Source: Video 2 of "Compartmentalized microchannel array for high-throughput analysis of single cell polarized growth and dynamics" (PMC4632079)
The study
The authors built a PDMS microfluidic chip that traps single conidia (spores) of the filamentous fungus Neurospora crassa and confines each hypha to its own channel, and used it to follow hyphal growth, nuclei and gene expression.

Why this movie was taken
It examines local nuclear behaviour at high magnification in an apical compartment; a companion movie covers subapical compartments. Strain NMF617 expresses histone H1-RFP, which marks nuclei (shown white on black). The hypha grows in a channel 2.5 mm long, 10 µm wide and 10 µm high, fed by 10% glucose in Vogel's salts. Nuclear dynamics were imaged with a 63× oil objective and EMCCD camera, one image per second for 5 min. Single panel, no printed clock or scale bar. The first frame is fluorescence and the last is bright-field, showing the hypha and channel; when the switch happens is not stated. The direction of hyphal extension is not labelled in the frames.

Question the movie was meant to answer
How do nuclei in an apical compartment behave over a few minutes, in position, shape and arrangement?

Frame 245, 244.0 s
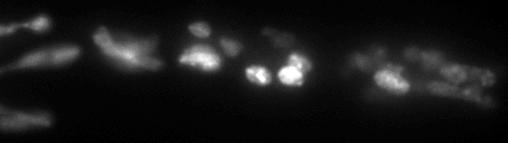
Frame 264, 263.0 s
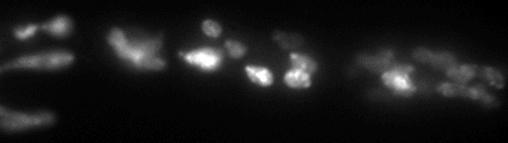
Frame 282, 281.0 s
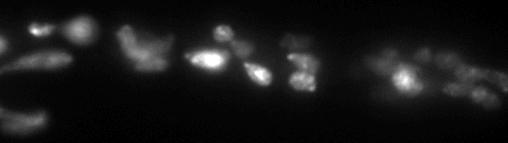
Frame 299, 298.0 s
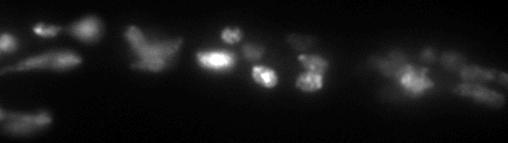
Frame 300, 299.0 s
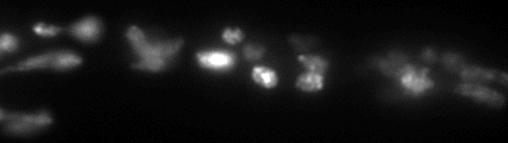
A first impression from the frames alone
Several separated nuclei are held by their rear ends at the same time and let go within about 10 s of each other. Seen: from about 244-257 s to 282 s the rear points of these nuclei stay nearly fixed or creep backward. The tapered nucleus withdraws its front and stalls. The smaller bright nucleus forms a sharp rear point that slips back slightly, and the rear dot on the upper member of the bright pair stays put. Between 282 and 291 s the rear points of the bright and smaller bright nuclei jump forward and blunt, the dot on the pair moves forward, and the tapered nucleus resumes its advance. The round upper nucleus among them barely moves in those 9 s, so a stage jump alone does not explain it. The notes describe these releases one by one, not as a shared event. Inference: the nuclei may share a load-bearing structure, such as a microtubule bundle that lets go, or a pulse of forward flow may overcome many tethers at once. Motors acting independently on each nucleus would not predict close timing. This is a single event, and a few pixels of stage drift may add to it.

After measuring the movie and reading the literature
Lagging nuclei in one lane surge together
Once in a five-minute movie of a growing fungal thread, nuclei that had been lagging along one side sped up towards the tip within about seven seconds of one another, just after two nuclei on the other side had stalled.

This is one event in one movie, its cause cannot be tested with a single histone label, and the nuclei were picked because they took part.

The paper says only that apical nuclei move forward in oval or pear shapes, and its figure samples the movie every 50 s, skipping the event.

From 230 to 281 s nuclei along the lower and middle part of the hypha lag at 0.06-0.13 px/s while the upper row runs at about 0.63 (one pixel is about 0.08 µm). Two of the four nuclei named by the first reader are visibly held: the small bright nucleus and the upper member of the bright pair have rear points that creep back by about 2 px. The bright nucleus was already advancing, and the tapered nucleus's tail is outside the frame.

Then all five tracked lower-lane nuclei speed up, at 280.5, 282, 283, 285 and 287 s. Time-shifting the tracks rarely matches this (p=0.0006 for the named four; 0.0002 for five). The change between lanes, +0.49 px/s, exceeds the largest elsewhere, +0.18.

The upper round nucleus, used by the first reader as a still reference, had been moving and stalled at 279 s; the bulb-shaped nucleus slowed at 280.5 s. Opposite responses exclude a stage jump as the whole cause. They also open a rival: the upper stall came first and may have rerouted flow.

Several measurements go against a shared release. The W-shaped nucleus and front cluster scarcely respond. All eight tracks show no overall correlation (0.02). The spread of onsets is not in itself unusual. The lanes are not generally opposed (+0.28). A nucleus in a separate side tube turned forward at 282.5 s, hinting at chance or a wider pressure change. Average advance is level in one weighting but rises from 0.33 to 0.40 px/s when weighted by area, so conserved flow is not shown.

I favour a coupled local release at about 40%, with rerouted flow and coincidence close behind. Subapical nuclei in Video S3 show no long-range coupling, so there is no repeat.

Anchored, stretched nuclei that return to the flow are known in Phytophthora, and concerted restarts and rear recoil in Neurospora trichogynes. What remains new is the near-synchronous surge of one lane in a vegetative tip. Two relevant papers could not be opened.

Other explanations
1. Flow rerouted across the hypha by an upper-lane stall, without shared tethers (about 27%). For: upper round nucleus slows at 279.0 s (277.5-280.5) and bulb at 280.5 (279-281.5), before pair dot, bright and small rears; the earliest lower onset, 280.5, overlaps. Against: two rears were held beforehand; upper and lower lanes are not normally opposed (whole-movie correlation +0.28). Conserved total flow is not established: the bin average is level (0.39 to 0.40 px/s) but the area-weighted average rises 0.33 to 0.40.
2. Chance coincidence of independent releases (about 23%). For: single post-hoc event, few objects, onset spread not exceptional, branch nucleus coincides too. Against: shift tests and lane-shift size; these do not correct for choosing the event.
3. Pressure or flow pulse shared by the main hypha and side tube (about 8%). For: branch reversal at 282.5 s; area-weighted average change +0.12 px/s, near the largest elsewhere (+0.14). Against: upper lane slows; front cluster 0.31 to 0.32 px/s.
4. Stage jump, focus or tracking artefact (about 2%). Against: opposite changes in the two lanes; edge, spot and flow measures agree. A small stage contribution cannot be measured, as no fixed feature is visible in fluorescence.

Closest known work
Nearest, PMC6775453 (passages read): Phytophthora palmivora A-type nuclei, anchored at one point, stretch in the flow, and about as often as the reverse (28%) return to passive transport and often round up; benomyl reduces stretching. Same: held, stretched nuclei released into flow. Differs: oomycete; described nucleus by nucleus in the passages read.
PMC8509652 (passages read): N. crassa trichogynes; female nuclei stop and later restart together, pear-shaped when pulled; a male nucleus stuck at a septum recoils from its rear. Same: species, concerted restart, rear recoil. Differs: sexual hyphae after fertilization, hypha-wide, minutes.
PMC13556228 (passages read): microtubule-driven stretching of Podospora male nuclei; not group release.
PMC10411585 (passages read): bulk flow plus dynein-dynactin move Neurospora nuclei. PMC2694278 and PMC5133687: passages read, nothing on this.
PMC2794216 and PMC2918927, both directly relevant by title or citation, could not be opened.
Left as new: near-synchronous speeding up of neighbouring nuclei in one lane of a vegetative tip, with opposite change in the other lane; one event.

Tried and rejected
Stage jump alone: rejected. Uniform whole-hypha pulse: disfavoured, since the front cluster is unchanged and the upper lane slows. Constant average flow: not upheld, depends on weighting. Standing opposition of lanes: rejected, correlation +0.28 over the movie and +0.10 at 225-299 s. Onset spread as evidence: not exceptional. Eight-track synchrony: joint peak p=0.034, correlation p=0.32. Bright rear spot track hops between spots near 271 s and merges after 285 s, so the half-height edge was used. S1 granule flow: regional correlations only 0.02-0.23, no use as a pulse test. Bright-front onset is poorly determined (90% 274-289.5 s). Ten literature searches found no clustered release.

